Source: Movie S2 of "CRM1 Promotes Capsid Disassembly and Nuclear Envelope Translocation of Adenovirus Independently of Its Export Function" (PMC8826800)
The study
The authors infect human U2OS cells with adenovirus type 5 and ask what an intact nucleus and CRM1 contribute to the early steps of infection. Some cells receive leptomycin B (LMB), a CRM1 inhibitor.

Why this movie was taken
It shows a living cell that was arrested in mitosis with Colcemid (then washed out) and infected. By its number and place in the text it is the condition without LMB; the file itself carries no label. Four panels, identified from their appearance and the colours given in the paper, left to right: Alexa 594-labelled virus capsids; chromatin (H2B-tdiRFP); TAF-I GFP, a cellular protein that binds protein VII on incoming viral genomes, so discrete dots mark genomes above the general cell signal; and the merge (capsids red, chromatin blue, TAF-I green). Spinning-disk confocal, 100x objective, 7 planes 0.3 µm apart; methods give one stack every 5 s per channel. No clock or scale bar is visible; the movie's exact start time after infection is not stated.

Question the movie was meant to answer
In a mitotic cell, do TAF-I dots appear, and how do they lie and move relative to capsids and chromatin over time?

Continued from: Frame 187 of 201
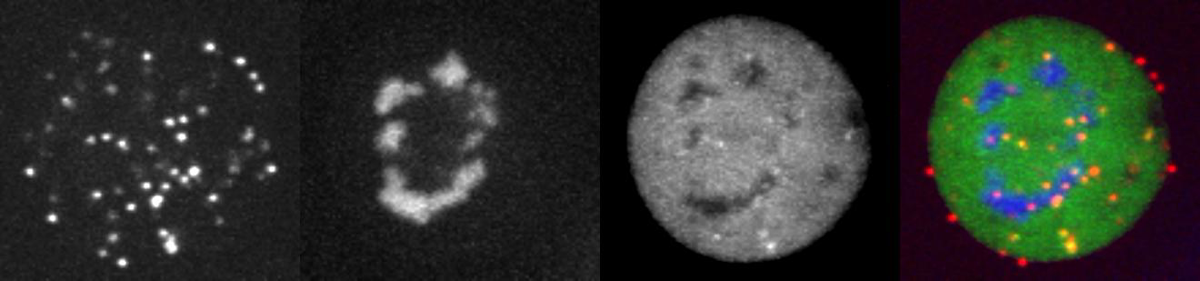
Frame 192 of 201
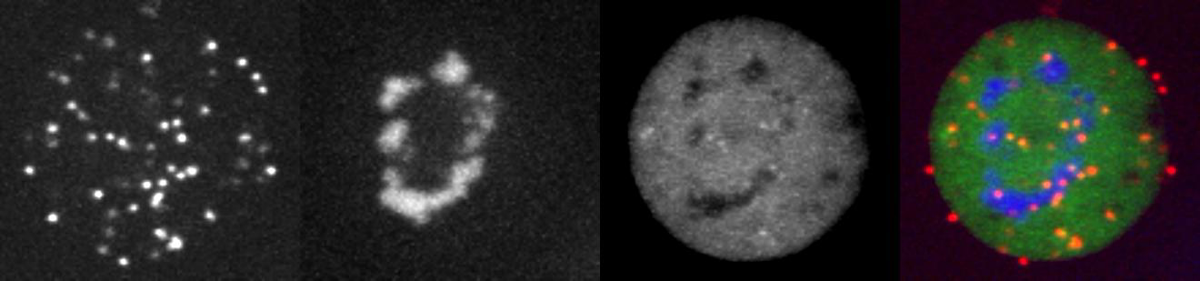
Opened particles still hold their genomes inside the ring, and the flicker of their signals is probably focal. The stationary particle and its neighbour beside the small chromosome mass both keep TAF-I on their capsids, but which dot is brighter switches between samples. The dot on the opposite inner side also varies from sample to sample. Repeated binding and release of TAF-I is possible, but small axial movements explain this more simply. The cell-wide signal falls by about a fifth in these 25 s or so, after rising by more than that in the preceding minute, so illumination or display changes contribute besides bleaching.

At the lower edge, the strong TAF-I dot weakens from the first step and is gone by the end, while the capsid group there loosens and regathers. A second dot, slightly farther in, stays with a capsid and is among the brightest in the cell at the end. So one opened particle has probably left the planes or the group, but exposure at this edge continues. Near the opposite side margin, TAF-I dots appear with capsids that change position between samples, consistent with exposed genomes still travelling with their shells, probably on microtubules.

The outer-margin capsids stay fixed without dots, and the chromosomes remain arrested.

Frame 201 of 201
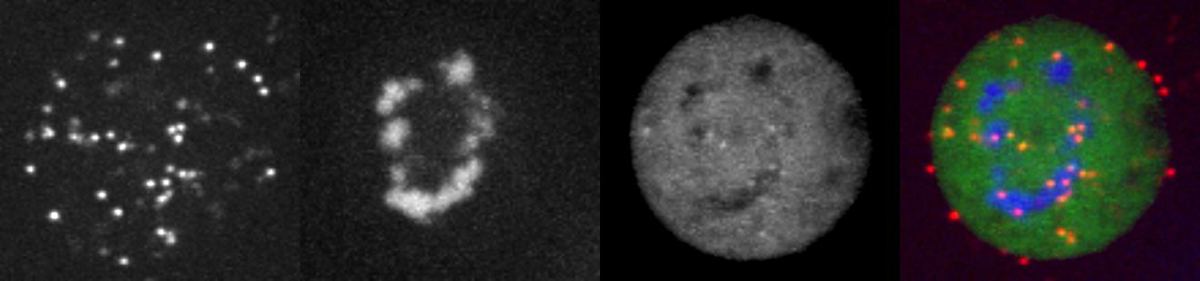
Several opened particles keep their exposed genomes to the end of the movie, still in or beside their capsids. The stationary particle inside the ring carries a TAF-I dot in every sample. Its neighbour by the small chromosome mass nearly loses its dot midway and regains it in place, and the dots on the opposite inner side and at the lower limb's tip also fade and recover. Small axial movements still explain this best. At the side margin, TAF-I dots recur with capsids, whereas the lower-edge group disperses to a few capsids without a clear dot. The double capsid spot keeps only a weak, variable signal. Most capsids stay unmarked, including those fixed along the outer margin.

The capsid-free dot on the upper chromosome mass has faded close to the cell level, so what dominates now is TAF-I on capsids, the reverse of the start.

The chromosomes end without a plate or anaphase. In this cell, then, genomes probably become accessible to TAF-I during mitosis, both near chromatin and far from it, so an intact nucleus is probably dispensable for this step. Durable separation of genome from capsid is not shown. CRM1's role needs the LMB-treated cell for comparison.

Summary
Adenovirus normally uncoats at nuclear pores. Here mitosis had removed the nuclear envelope, so capsids, chromosomes and TAF-I shared one cytoplasm. The movie lasts about 17 min if each frame is one 5 s stack.

The cell stayed in a prometaphase-like arrest throughout, and its chromosome ring changed shape without forming a plate or entering anaphase. Two kinds of TAF-I dot appeared. Early on, most lay on chromosomes with no capsid. One was there at frame 1 and faded by about frame 40; another appeared by frame 18 and held its place for about 14 min. A companion cell with an empty capsid panel has similar chromosomal dots, so these may be host TAF-I foci rather than genomes.

The other kind sat on capsids. Brief ones appeared near the cell edge from about frame 24 (2 min). From about frame 83 (7 min) TAF-I built up over minutes on stationary capsids whose own signal did not rise. The share of capsids with TAF-I went from none in the first 20 frames to about 6% by frames 81–100 and 25–32% after frame 120. Over the same time capsids became less mobile: about 5% held their place for five frames at the start, and about 40% in the second half. Most capsids at any time had no dot.

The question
The movie answers this partly. TAF-I dots clearly appear on capsids in this mitotic cell, so protein VII genomes probably become accessible without an intact nucleus (frames 83–201). Some of these capsids are stationary at or inside the chromosome ring (97–201); others are near the cell edge, some of them moving (24–64, 187–201). Capsid-bound dots thus occur both near and far from chromosomes.

The capsid-free dots on chromosomes (frames 1–190) cannot be taken as released genomes. Whether genomes fully leave their capsids or attach to chromatin remains unclear: no departure or capture was seen. One double capsid spot lost most of its TAF-I around frames 168–174 while its capsids stayed, a possible departure. One cell cannot show CRM1's role. A second unlabelled movie of a mitotic cell with capsids, probably the LMB condition, reaches only about 10% marked capsids, but start times and virus load are not matched.

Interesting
1. Exposure may follow anchoring. TAF-I rose slowly on two capsids that had already stopped, one of them still for minutes, and capsids in general became both more stationary and more often marked. Docking or a stalled motor might promote opening, or both may simply increase with time after infection. Confidence is moderate for the order at these sites, low for the cause. Comparing dot onset on stationary and mobile capsids in many cells, in deeper stacks, could test it.

2. Opened capsids may retain genomes. Several dots stayed with their capsids for minutes, so exposing protein VII and releasing the genome may be separate steps, the second perhaps needing pores or motor pulling. Confidence is moderate for persistent pairing, low for the cause. Directly labelled viral DNA and super-resolution imaging could measure separation, and cells could be followed through envelope reassembly.

3. Mitotic chromosomes may carry their own TAF-I foci. Condensed chromosomes mostly exclude TAF-I, yet small dots sit on them with or without capsids in the cell. TAF-I (SET) is found with shugoshin at inner centromeres in mouse meiosis II (PMC3784508), so centromeres are one candidate. Confidence is high that such dots occur without visible capsids, low for their identity. Staining the same cells for protein VII and a centromere marker would separate host foci from genomes.

